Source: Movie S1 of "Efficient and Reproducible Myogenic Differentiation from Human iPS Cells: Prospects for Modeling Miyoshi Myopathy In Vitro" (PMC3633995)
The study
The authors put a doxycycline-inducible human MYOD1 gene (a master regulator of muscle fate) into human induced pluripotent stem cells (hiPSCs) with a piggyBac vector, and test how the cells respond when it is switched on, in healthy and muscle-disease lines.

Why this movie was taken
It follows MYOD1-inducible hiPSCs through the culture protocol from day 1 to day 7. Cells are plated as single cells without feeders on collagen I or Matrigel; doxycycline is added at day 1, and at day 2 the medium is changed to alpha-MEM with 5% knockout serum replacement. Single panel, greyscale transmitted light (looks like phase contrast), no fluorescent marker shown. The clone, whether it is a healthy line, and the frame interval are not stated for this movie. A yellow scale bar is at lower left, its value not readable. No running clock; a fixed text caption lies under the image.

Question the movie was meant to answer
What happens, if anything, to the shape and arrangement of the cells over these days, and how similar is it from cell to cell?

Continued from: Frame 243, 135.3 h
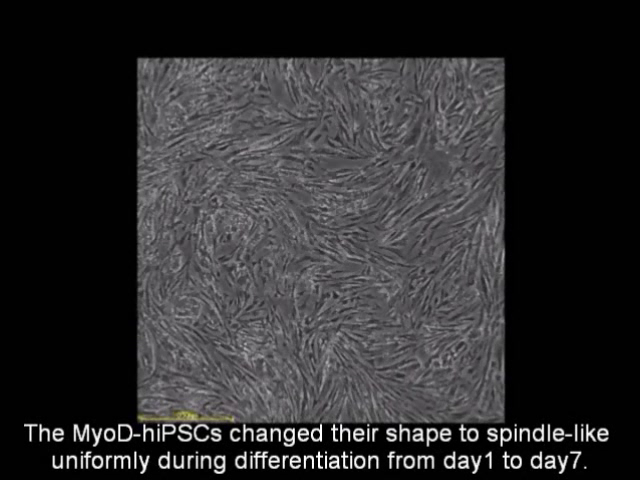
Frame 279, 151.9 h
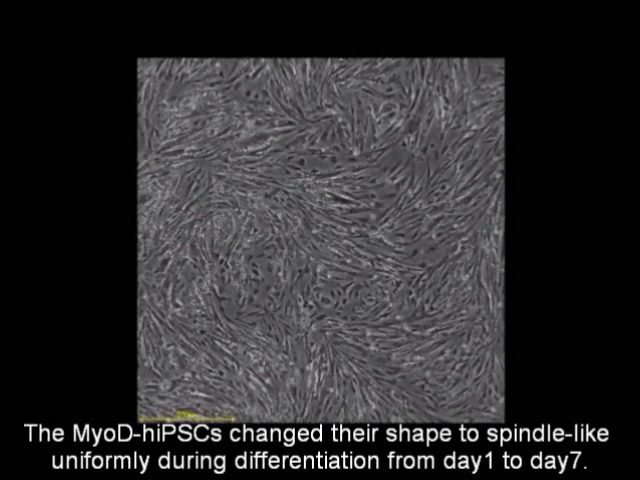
The cells keep their spindle form and strengthen the streams around the tangled area left of centre, while shorter cells within it become more obvious. Slender cells in the lower left run increasingly parallel from about 143.6 h, and others curve around the upper edge of the tangle by 149-152 h, as expected if contact guidance and traction wrap files around a zone of conflicting directions. Across the field, cell shape no longer advances: dark bodies stay about 2.5 to 2.6 times as long as wide.

Late in the interval, mostly between 149.1 and 151.9 h, dark oval bodies stand out in smooth patches left of, below and above the centre. These could be nuclei of flat cells, poorly converted or rounding cells, or cells exposed as neighbours pull away. Sharper focus adds to their prominence. Closely spaced nuclei would also suit fusion, but no shared cell outline is visible.

The ring-like cells at the lower right lose definition after about 140 h as elongated neighbours close in. About 128 h after doxycycline, spindle conversion is widespread, but a visible minority still departs from it.

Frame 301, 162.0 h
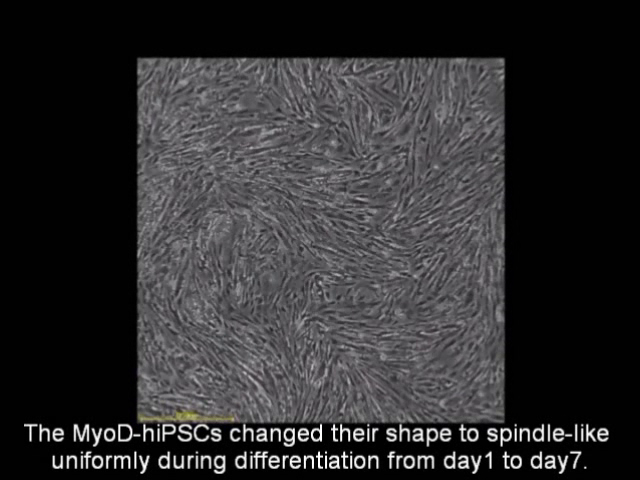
The cells are absorbing most of the irregular areas back into the streams, so the layer becomes more evenly spindle-like as day 7 approaches. The dark oval bodies that stood out at 151.9 h become less distinct from about 155 h, and by 160-162 h slender cells occupy much of the smooth area right of and above the centre. This gradual loss, as elongated neighbours move in, favours exposed or flat cells being overlain or realigned over a permanently unconverted group; I gave that minority too much weight at 151.9 h. Late elongation of slow responders is possible, but softer contrast could also hide them.

Left of centre, files curl around a granular patch, and a smooth strip beside it is distinct from 157 to 160 h before narrowing. Contact guidance and traction probably sustain this whorl where stream directions conflict.

About 138 h after doxycycline, shape is widely shared while direction remains local. Such packing would suit fusion, but no clear myotubes are visible.

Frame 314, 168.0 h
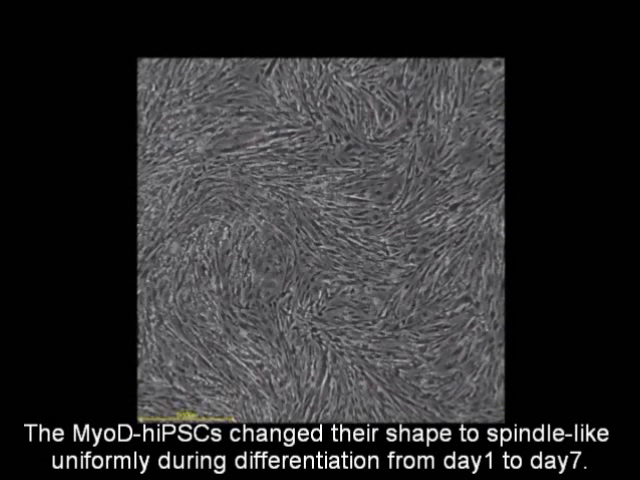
The cells end day 7 as a packed spindle layer in which shape is nearly settled but arrangement still moves. Left of centre, the granular patch and its smooth strip lose definition from about 164 h, and by 168.0 h slender cells sweep over the whorl in smoother arcs. A tight loop of curved cells at the upper right, already there at 162.0 h, persists, so the streams still bend around places where directions conflict. Contact guidance and traction probably maintain both.

Small smooth patches with dark oval bodies remain inside the whorl and right of and above the centre, so my 162.0 h note overstated how fully these areas were absorbed. They could hold flat cells, nuclei or poorly converted cells.

About 144 h after doxycycline, spindle conversion is population-wide but not strictly uniform, and direction stays local. This fits MYOD1 acting across the culture, although without an uninduced control or muscle marker the movie cannot prove cause or identity. Fusion remains unresolved, with no clear myotubes.

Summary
These hiPSCs carry a doxycycline-controlled MYOD1 gene, whose product, in other systems, opens muscle genes and drives cell-cycle exit. At 24 h the cells formed an open network of compact patches and stretched edge cells. They lost most early processes, then from about 33 h expanded, probably by division together with edge migration, into a nearly closed sheet of mainly short, polygonal cells by about 45 h; local gaps kept opening and refilling. Shape changed slowly at first: dark cell bodies were about 1.8 times as long as wide until 50 h, 2.0 by 85-90 h, 2.2 by 103-108 h, 2.4 by 124 h and about 2.6 from 135 h. Local alignment hardly rose before about 97 h, then climbed with further elongation, first right of centre and later on the left, and levelled off after about 135 h in streams bending around whorls and fans. MYOD1 probably drove the elongation, perhaps by loosening epithelial adhesion and reorganising actin, with crowding and the medium change as possible contributors. Contact guidance and traction probably set the directions. No clear myotubes appeared, and fusion could not be judged.

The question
The movie answers this partly. It clearly shows a population-wide change from short, polygonal cells (53.4 h) through a mixed layer (74.1 to 96.7 h) to spindle cells (112.8 h) and long, ordered streams (168.0 h). The 24.0 h frame shows that some elongation preceded any likely MYOD1 effect, and slender profiles at the left edge, lower right and near the top persisted from the first day into the fourth. "Uniformly" holds for the endpoint better than for the route: neighbourhoods converted at different times, short cells lingered left of centre, and about a fifth of dark bodies were still short at the end. Direction is shared only locally. Cells were not tracked individually. Most recorded images are shown twice, so timing is good to about an hour; apparent gains between refocusing steps (64.9, 85.2, 102.7-103.6 and 135.3 h) are partly focus, and sharp views should be compared with sharp views. Without an uninduced control or muscle marker, the movie cannot establish MYOD1 as the cause or muscle as the identity.

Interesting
Most elongation came late and together with alignment. By 85-90 h cells had made about a fifth of their total change in shape and a tenth of their change in local order; by 124 h about three quarters and two thirds. Elongation leads slightly, so MYOD1 may start the shape change while crowding mechanics amplify both. In a related MYOD1-inducible line, MYOG appears a day after doxycycline, myosin heavy chain at three days and aligned myotubes from five [PMC10213064], so genes may run well ahead of shape. I am fairly confident of the sequence, less of the cause. Compare plating densities and brief myosin inhibition after 85 h, measuring cell aspect ratio and local alignment separately.

Whorls and fans form where streams conflict; one left of centre lasted from about 135 h to the end and a tight loop at the upper right from about 138 h. In myoblast sheets, some stationary defects are where a second cell layer starts [PMC10019763]. Whether that happens here is a guess. Map defects in several fields, then stain for myosin heavy chain and nuclei.

Two minorities stand apart. Slender cells present from the first day could be spontaneously differentiated or carried-over fibroblast-like cells. Smooth patches with dark oval bodies around 152 h and 168 h could be flat, poorly converted cells or merely exposed nuclei. In related clones about a fifth to a quarter of cells lacked detectable MYOD1 protein after three days of doxycycline [PMC10213064]. My confidence is low. Stain for MYOD1, OCT4 and a membrane marker, and track sparsely labelled cells from doxycycline onward.

